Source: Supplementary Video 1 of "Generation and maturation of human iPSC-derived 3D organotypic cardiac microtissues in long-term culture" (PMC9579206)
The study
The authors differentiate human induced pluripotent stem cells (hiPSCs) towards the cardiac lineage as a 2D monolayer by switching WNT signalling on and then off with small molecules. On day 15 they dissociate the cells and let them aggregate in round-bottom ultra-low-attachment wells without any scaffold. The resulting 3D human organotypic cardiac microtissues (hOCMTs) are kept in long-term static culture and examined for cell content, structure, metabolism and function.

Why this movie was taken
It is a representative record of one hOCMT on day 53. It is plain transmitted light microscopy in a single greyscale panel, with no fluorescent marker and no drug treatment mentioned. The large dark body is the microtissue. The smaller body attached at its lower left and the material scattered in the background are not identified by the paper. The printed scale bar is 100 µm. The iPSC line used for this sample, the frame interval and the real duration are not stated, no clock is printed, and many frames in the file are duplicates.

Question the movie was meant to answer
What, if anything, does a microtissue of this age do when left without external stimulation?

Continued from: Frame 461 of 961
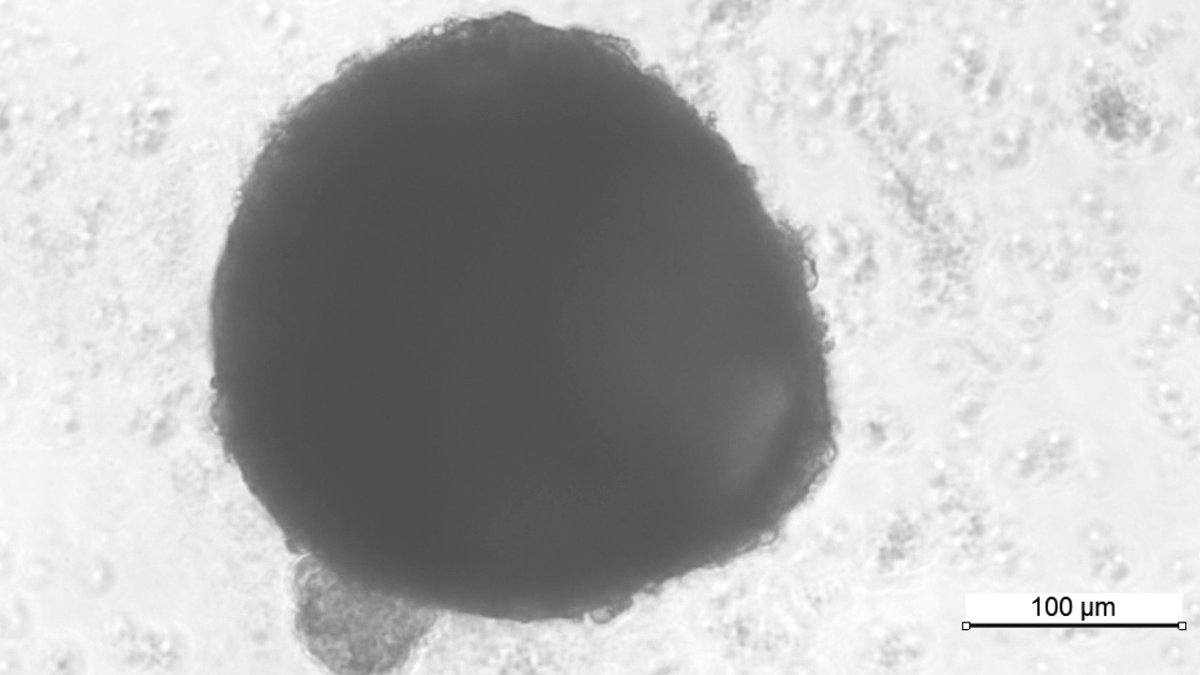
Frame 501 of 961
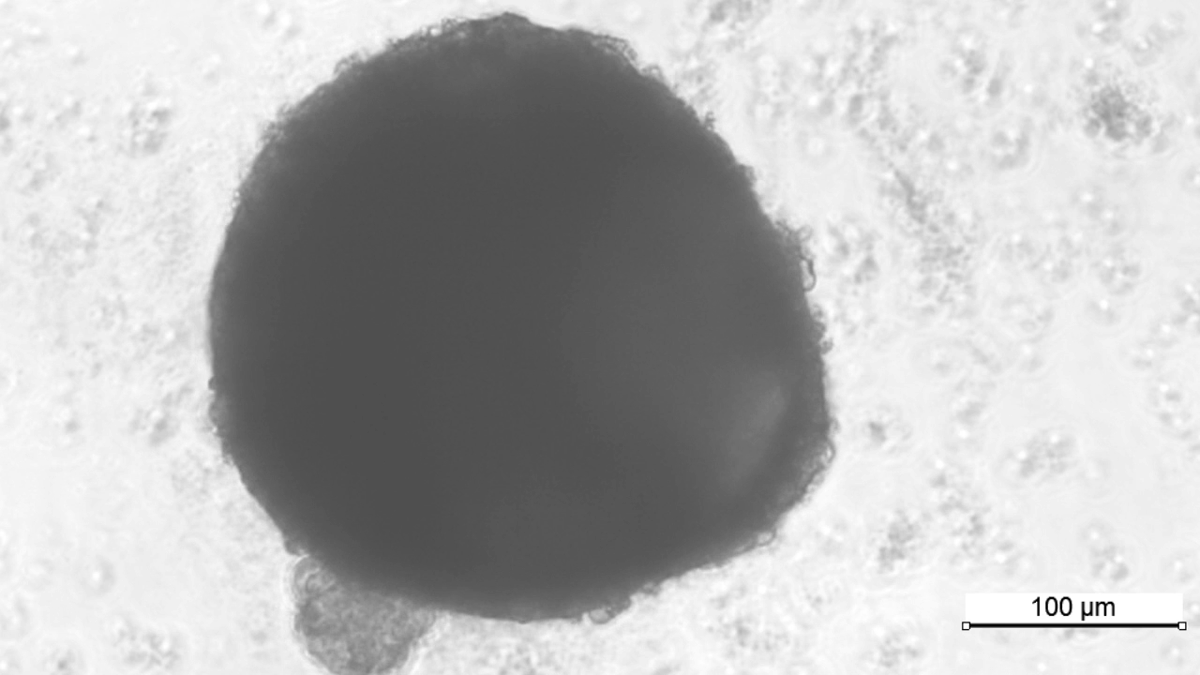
The microtissue beats once more without stimulation, and the shape of this cycle modestly strengthens the reading that the swing away from the paler side is systole. It rests through frame 474, drifting at most another 1 µm outward, then both flanks reach full displacement of about 7 µm by frame 481. They hold through frame 494, then come back to within about 2 µm of rest by frame 501. The onset has no visible lead-in and reaches a flat plateau, whereas the return again stops just short of rest. That would fit abrupt calcium-triggered recruitment of sarcomeres, then a last phase of slow tension decay and elastic recoil, none of which is measured.

This contraction begins about 48 frames after the one seen at frame 433, again matching the 45–50 frame rhythm. Contraction and rest occupy broadly similar parts of the cycle, so their durations say little about phase. The translucent zone loses its streak throughout the hold and regains it on return, while the attached lobe follows by about 3 µm, roughly half as far as the body.

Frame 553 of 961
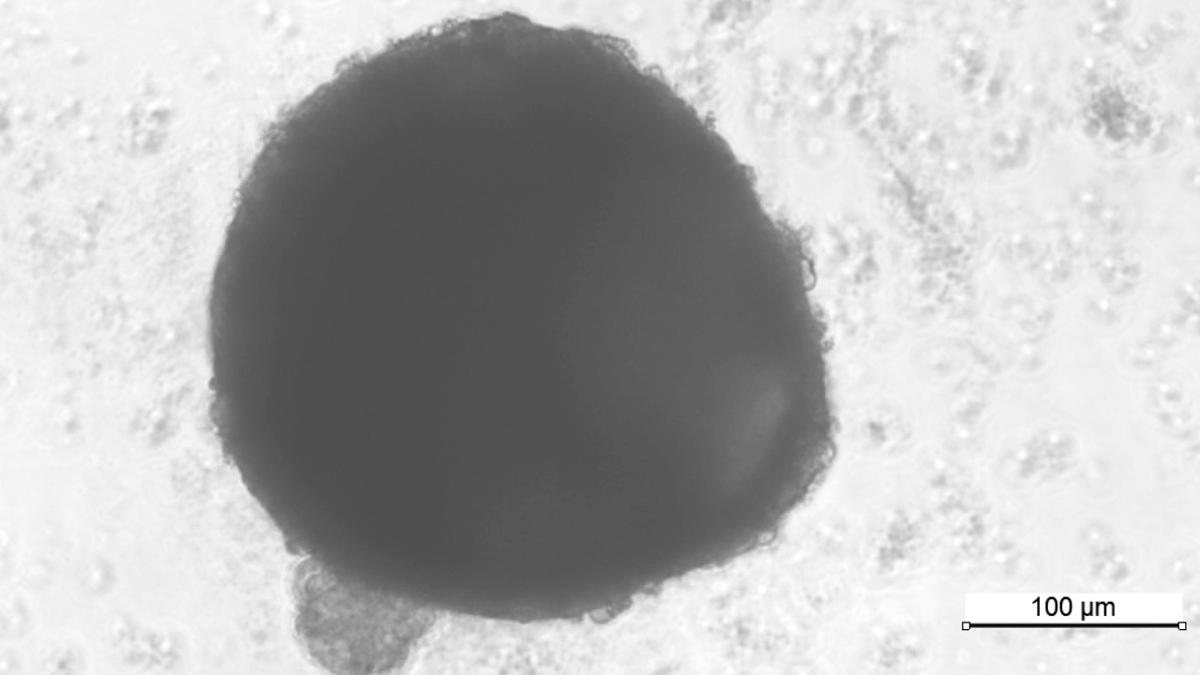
The microtissue completes another unpaced cycle, and its shape again favours the swing away from the paler side as systole. After finishing the last 1–2 µm of the previous recovery, it rests through frame 527. By frame 536 both flanks are fully displaced by about 7 µm. They have recovered 1–2 µm by frame 544 and are within about 1 µm of rest by frame 553. A stroke completed at once, followed by a return spread over more than one step, fits cardiomyocytes recruited almost together, probably through gap junctions, then losing tension gradually as calcium is cleared. Neither voltage nor calcium is imaged.

The translucent zone follows the same course, losing its streak at frame 536 and only partly regaining it at frame 544, so its change tracks the degree of displacement. The stroke begins about 54 frames after the last, still compatible with the earlier rhythm, and its undiminished amplitude shows no fatigue. Width stays nearly constant and the attached lobe follows by 3–4 µm, consistent with passive dragging.

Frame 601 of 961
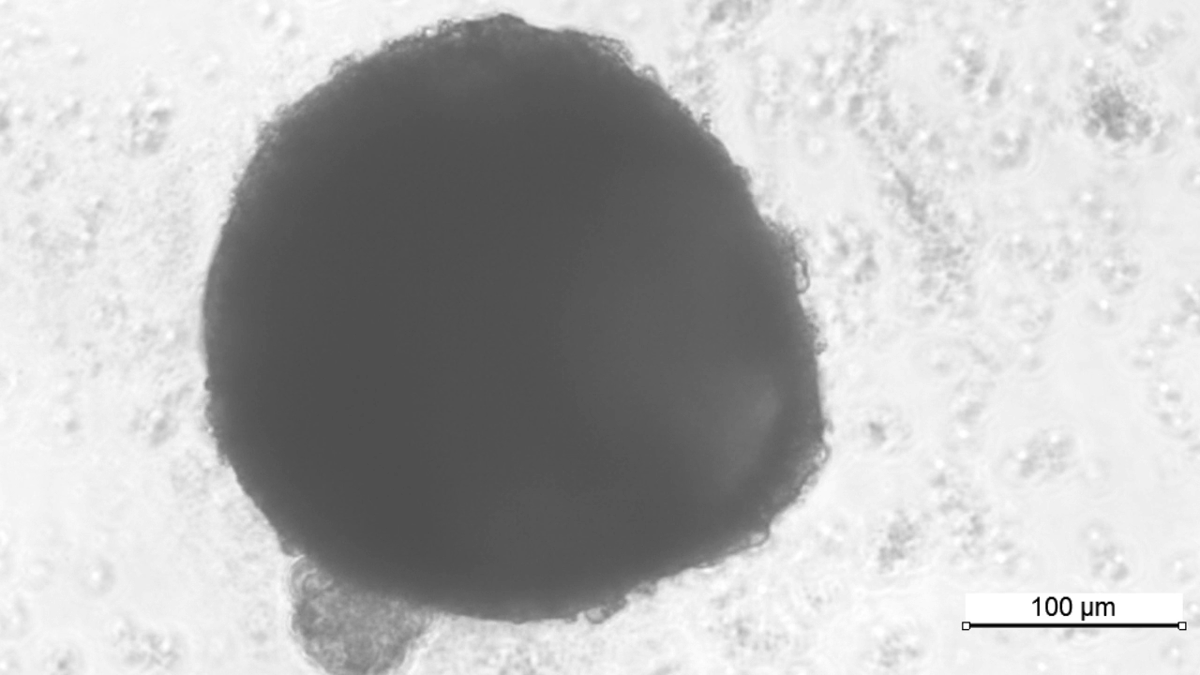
The microtissue rests, then beats again without stimulation, and frame 601 catches it part-way through what is probably relaxation. Both flanks finish the last micrometre or so of the previous recovery and hold still through frame 577, then are displaced by 6–7 µm away from the paler side by frame 585. They have begun easing back by frame 593 and are still about 4–5 µm short of rest at frame 601.

A stroke completed at once, followed by a return that is unfinished two samples later, again fits near-synchronous recruitment of coupled cardiomyocytes and then gradual tension loss as calcium is cleared. This supports the phase assignment, although neither calcium nor force is measured and duplicate frames could alter the apparent speeds.

The stroke starts about 44 frames after the last, so the pacemaker still fits its earlier rhythm. The translucent zone's streak blurs at frame 585 and is partly restored by frame 601, while the attached lobe remains displaced by only about 2 µm, consistent with passive dragging.

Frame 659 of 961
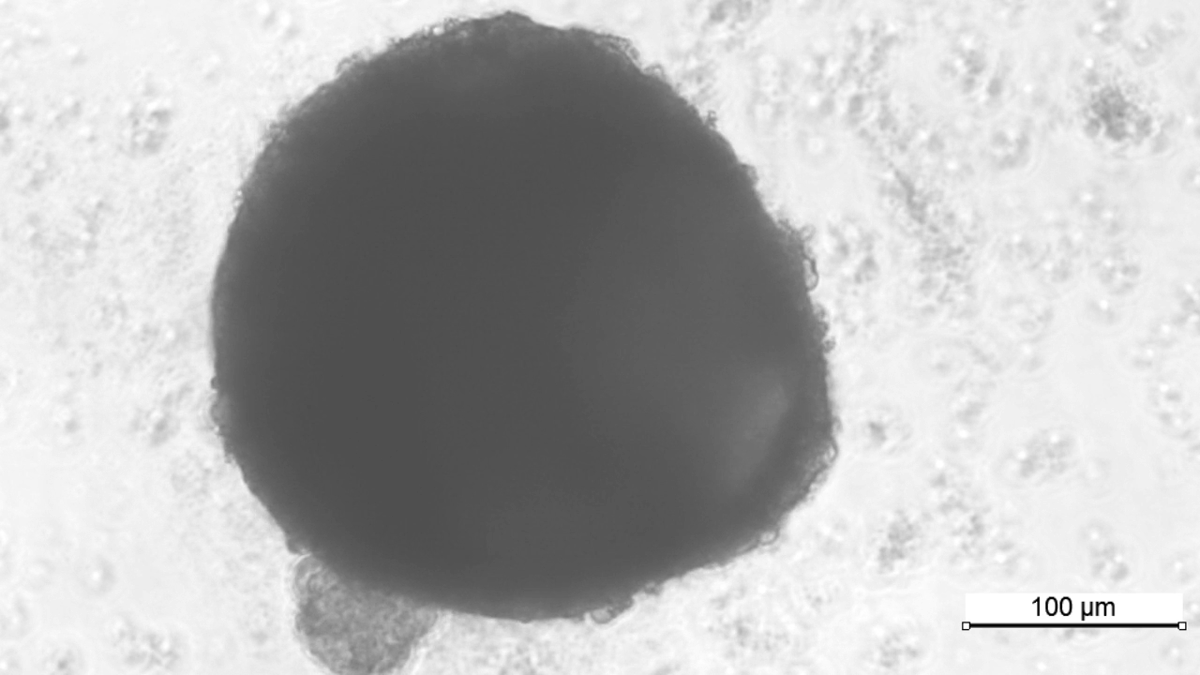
The microtissue finishes one relaxation, contracts again without stimulation and relaxes back to rest, this time with only a short pause between beats. Both flanks are still about 3 µm short of rest at frame 611 and reach it by frame 620. By frame 630 they have swung about 6 µm away from the paler side. They hold through frame 640, recover only about half the distance by frame 649 and rest by frame 659.

A one-sample stroke followed by two graded returns again favours this swing as systole, with tension fading as calcium is cleared, though calcium is not measured. The stroke comes about 35–53 frames after the last, so the rhythm still fits. The pause is shorter because the preceding relaxation ran longer than that of the beat near frame 536, perhaps from slower calcium removal, or simply from duplicate frames.

Undiminished amplitude still gives no sign of fatigue. The translucent zone blurs and recovers with each swing, and the attached lobe trails by 2–3 µm.

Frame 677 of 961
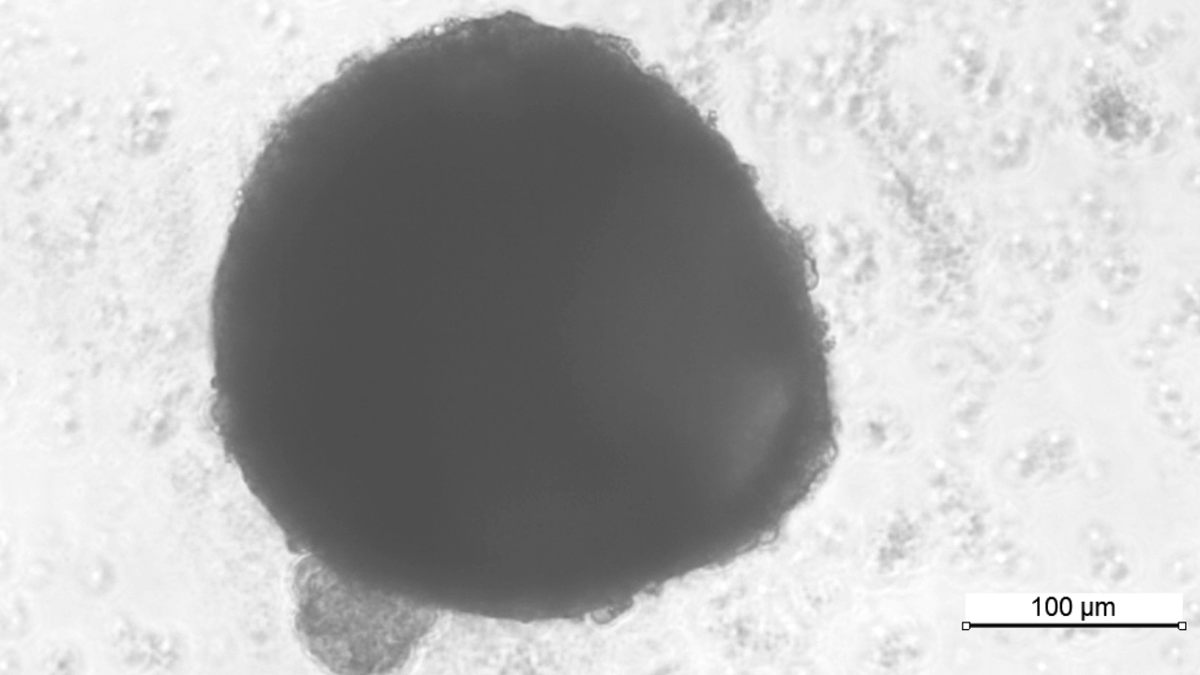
The microtissue stays in what is probably diastole throughout this interval. Both flanks, the surface cells on the paler side and the attached lobe hold their positions from frame 659 to 677, and the translucent zone keeps its streak, so there is no new beat and no further recoil. The previous relaxation was therefore essentially complete by frame 659.

This pause is already longer than the short one before the last beat, so that brief rest did not mark a lasting loss of diastolic time. The last stroke began between frames 620 and 630, so at least 47 frames have passed without another. That is still within the earlier rhythm, and a beat is due rather than clearly missed. Pacemaker cells may be depolarising slowly toward threshold now, but a still outline cannot show this because voltage is not imaged, and duplicate frames may stretch the pause.

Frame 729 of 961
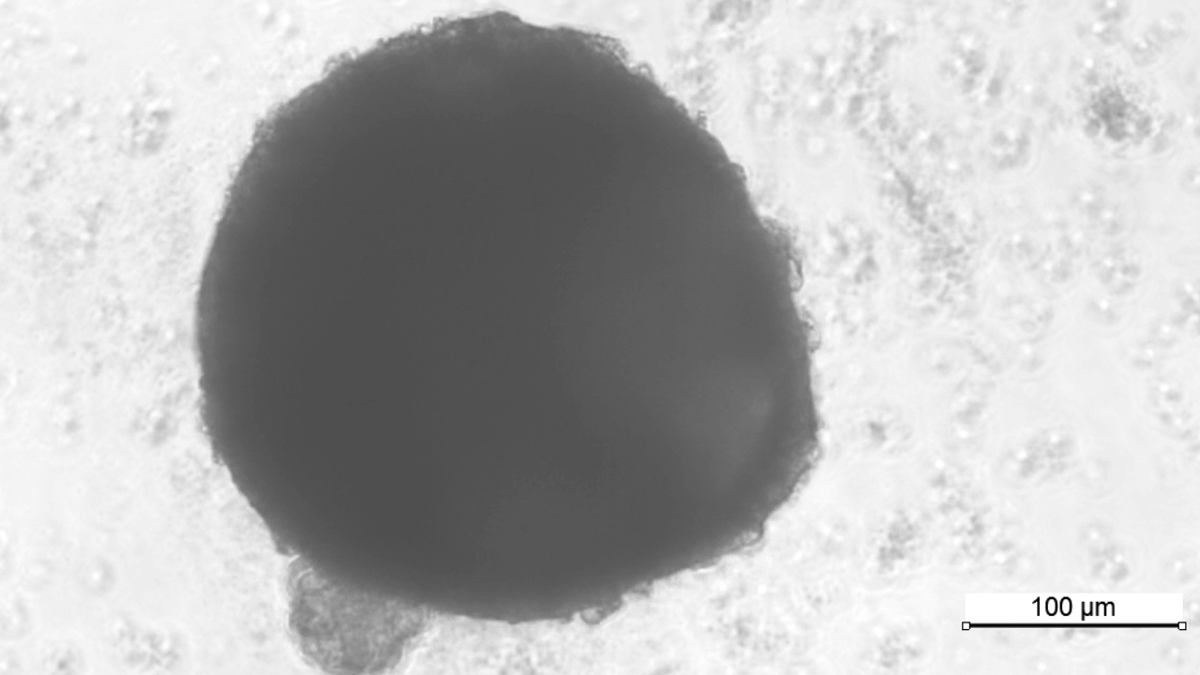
The microtissue ends its pause with the expected beat, relaxes fully and has begun another by frame 729, still without stimulation. Both flanks are displaced about 7 µm away from the paler side by frame 686 and hold through about frame 693. They recover about 2 µm by frame 703, are within roughly 1 µm of rest by about frame 713 and stay there through frame 720, before swinging out again by frame 729.

These strokes come about 56 and 48 frames after their predecessors, so one pacemaker rhythm still fits. The long pause was therefore ordinary diastole, not a failing beat. The quick strokes and the graded return between them again favour this swing as systole, with sarcomere tension probably fading as calcium is cleared.

Just before the second swing the paler flank has moved about 1.5 µm and the opposite one about 1 µm, and at frame 729 it is still about half a micrometre ahead, suggesting slight net shortening that starts before the rocking. Its streak blurs with each beat, while the attached lobe trails by 3–4 µm.

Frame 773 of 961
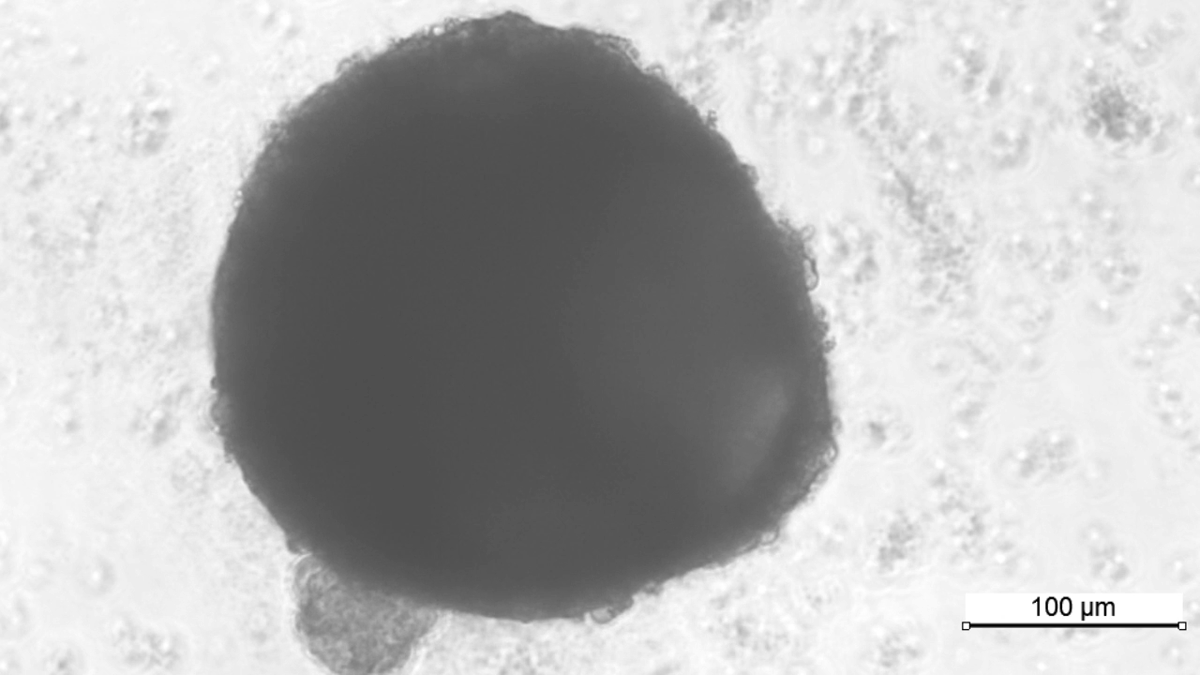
The microtissue holds the contraction seen at frame 729, relaxes, then rests without starting a new beat. Both flanks stay displaced through frame 744, drifting by less than about 1 µm, then return about 6 µm toward the paler side by frame 751 and creep another 1–2 µm by frame 773. The plateau, release and slow tail would fit sustained cross-bridge tension, then calcium clearance, with passive tissue recoil finishing the return, though neither calcium nor force is measured.

Most of this recovery fits between two samples, as it did after the beat at frame 433, so "graded return" does not describe every beat. Only the late tail is clearly slow here, so systole remains a probable label for the swing.

About 44–53 frames have passed since this stroke began, so the next beat is due but not clearly missed. The translucent zone regains its streak with the main return, and the attached lobe follows by 2–3 µm, still consistent with passive dragging.

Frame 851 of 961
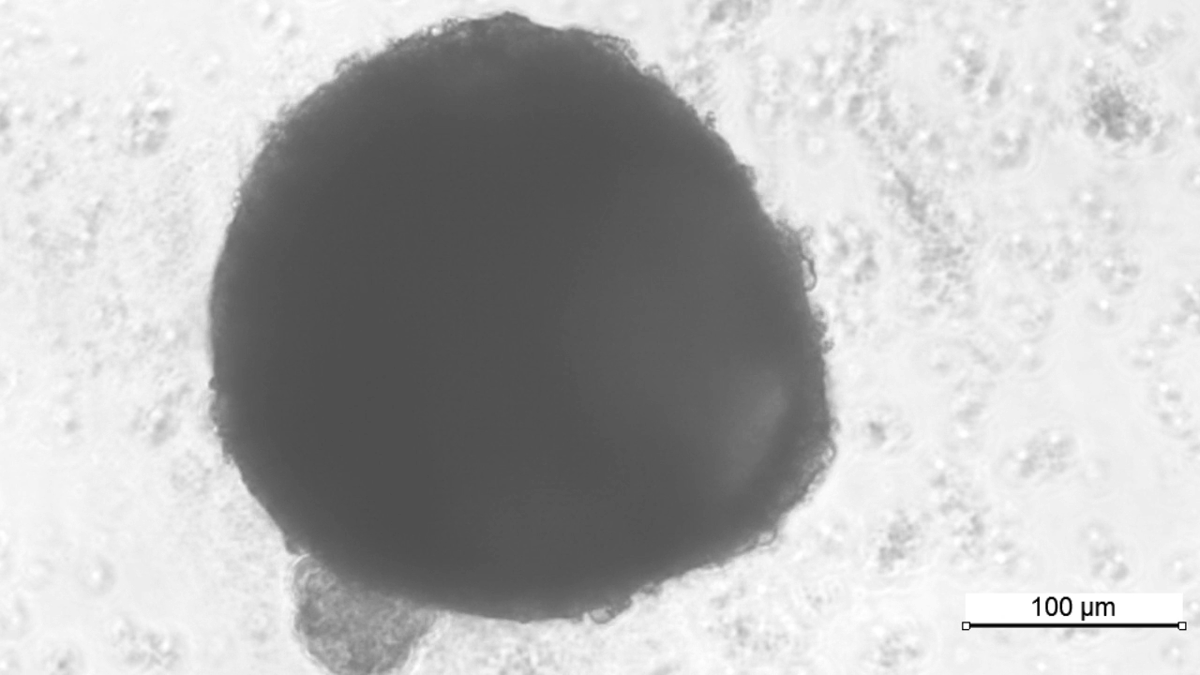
The microtissue delivers the beat that was due and then another, still without stimulation. Both flanks swing about 7 µm away from the paler side as soon as the beat appears near frame 775 and stay there to frame 799, are back near rest by frame 812, then swing out equally far from about frame 825 and are still displaced at frame 838. By frame 851 they lie within about 1 µm of rest.

The strokes follow their predecessors by about 46 and 50 frames, so one intrinsic pacemaker still accounts for the rhythm. Matching amplitudes indicate that much the same coupled cardiomyocytes probably respond each time, without visible fatigue.

Both strokes are abrupt. The first return is mostly sudden with a slow tail, and the second steps down through about 3 µm to 1 µm, so the recoveries remain slower overall and the swing remains the probable systole. The small shortfall at frame 851 fits the slow last phase of relaxation seen before. Body width falls by less than 1 µm, the translucent zone's streak blurs and returns with each swing, and the attached lobe follows about half as far.

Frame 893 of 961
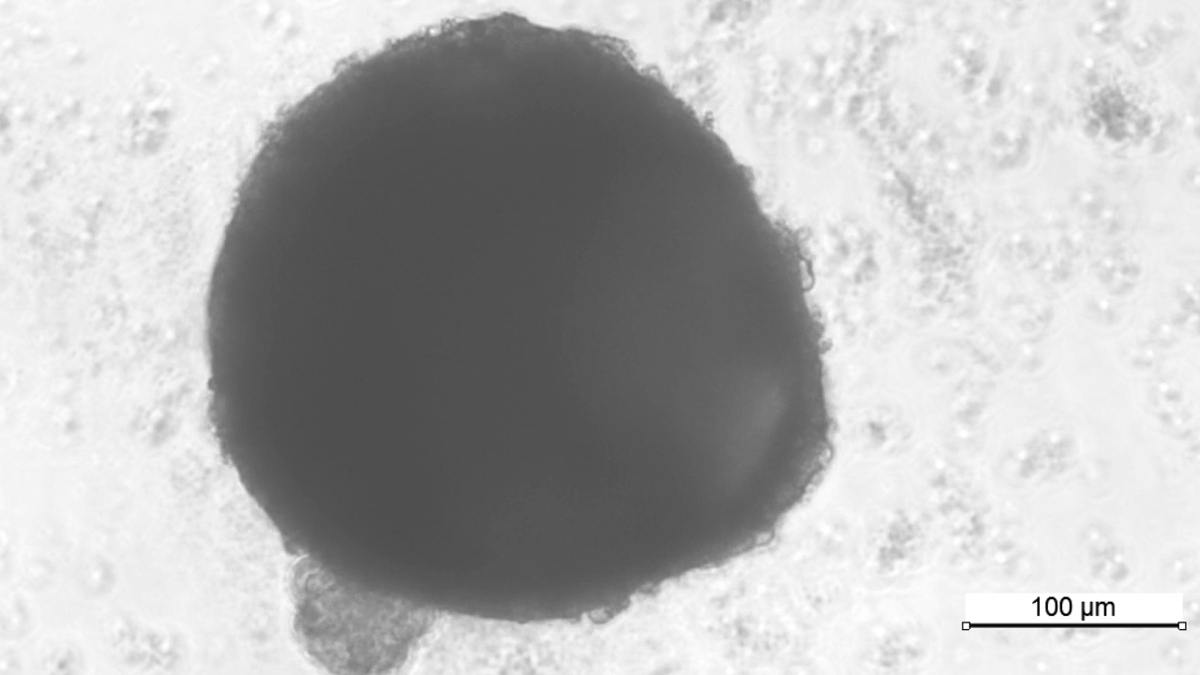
The microtissue completes another unpaced beat, and here the stroke can be followed as it builds. After frame 851 it is still about 1 µm short of rest when the next beat starts near frame 865: the paler flank moves first, by about half a micrometre, while the opposite flank stays put, so the body narrows slightly before it rocks. Both flanks then reach about 6 µm away from the paler side by frame 879 and 7–8 µm by about frame 883. They have eased back to about 6 µm by frame 891 and lie about 2 µm from rest at frame 893.

Early narrowing followed by a large swing fits sarcomeres shortening first and the ball then tilting on its contact point. The main rise is again abrupt, but the return also drops quickly once it starts, so in this interval speed alone only weakly favours the swing as systole. Duplicate frames blur both.

The stroke starts about 50 frames after the last, so the pacemaker rhythm holds. The translucent zone's streak softens and recovers with the swing, while the attached lobe hardly moves at the onset and then follows by 2–3.5 µm, as expected of passive dragging. Automaticity and coupling probably both persist at this age.

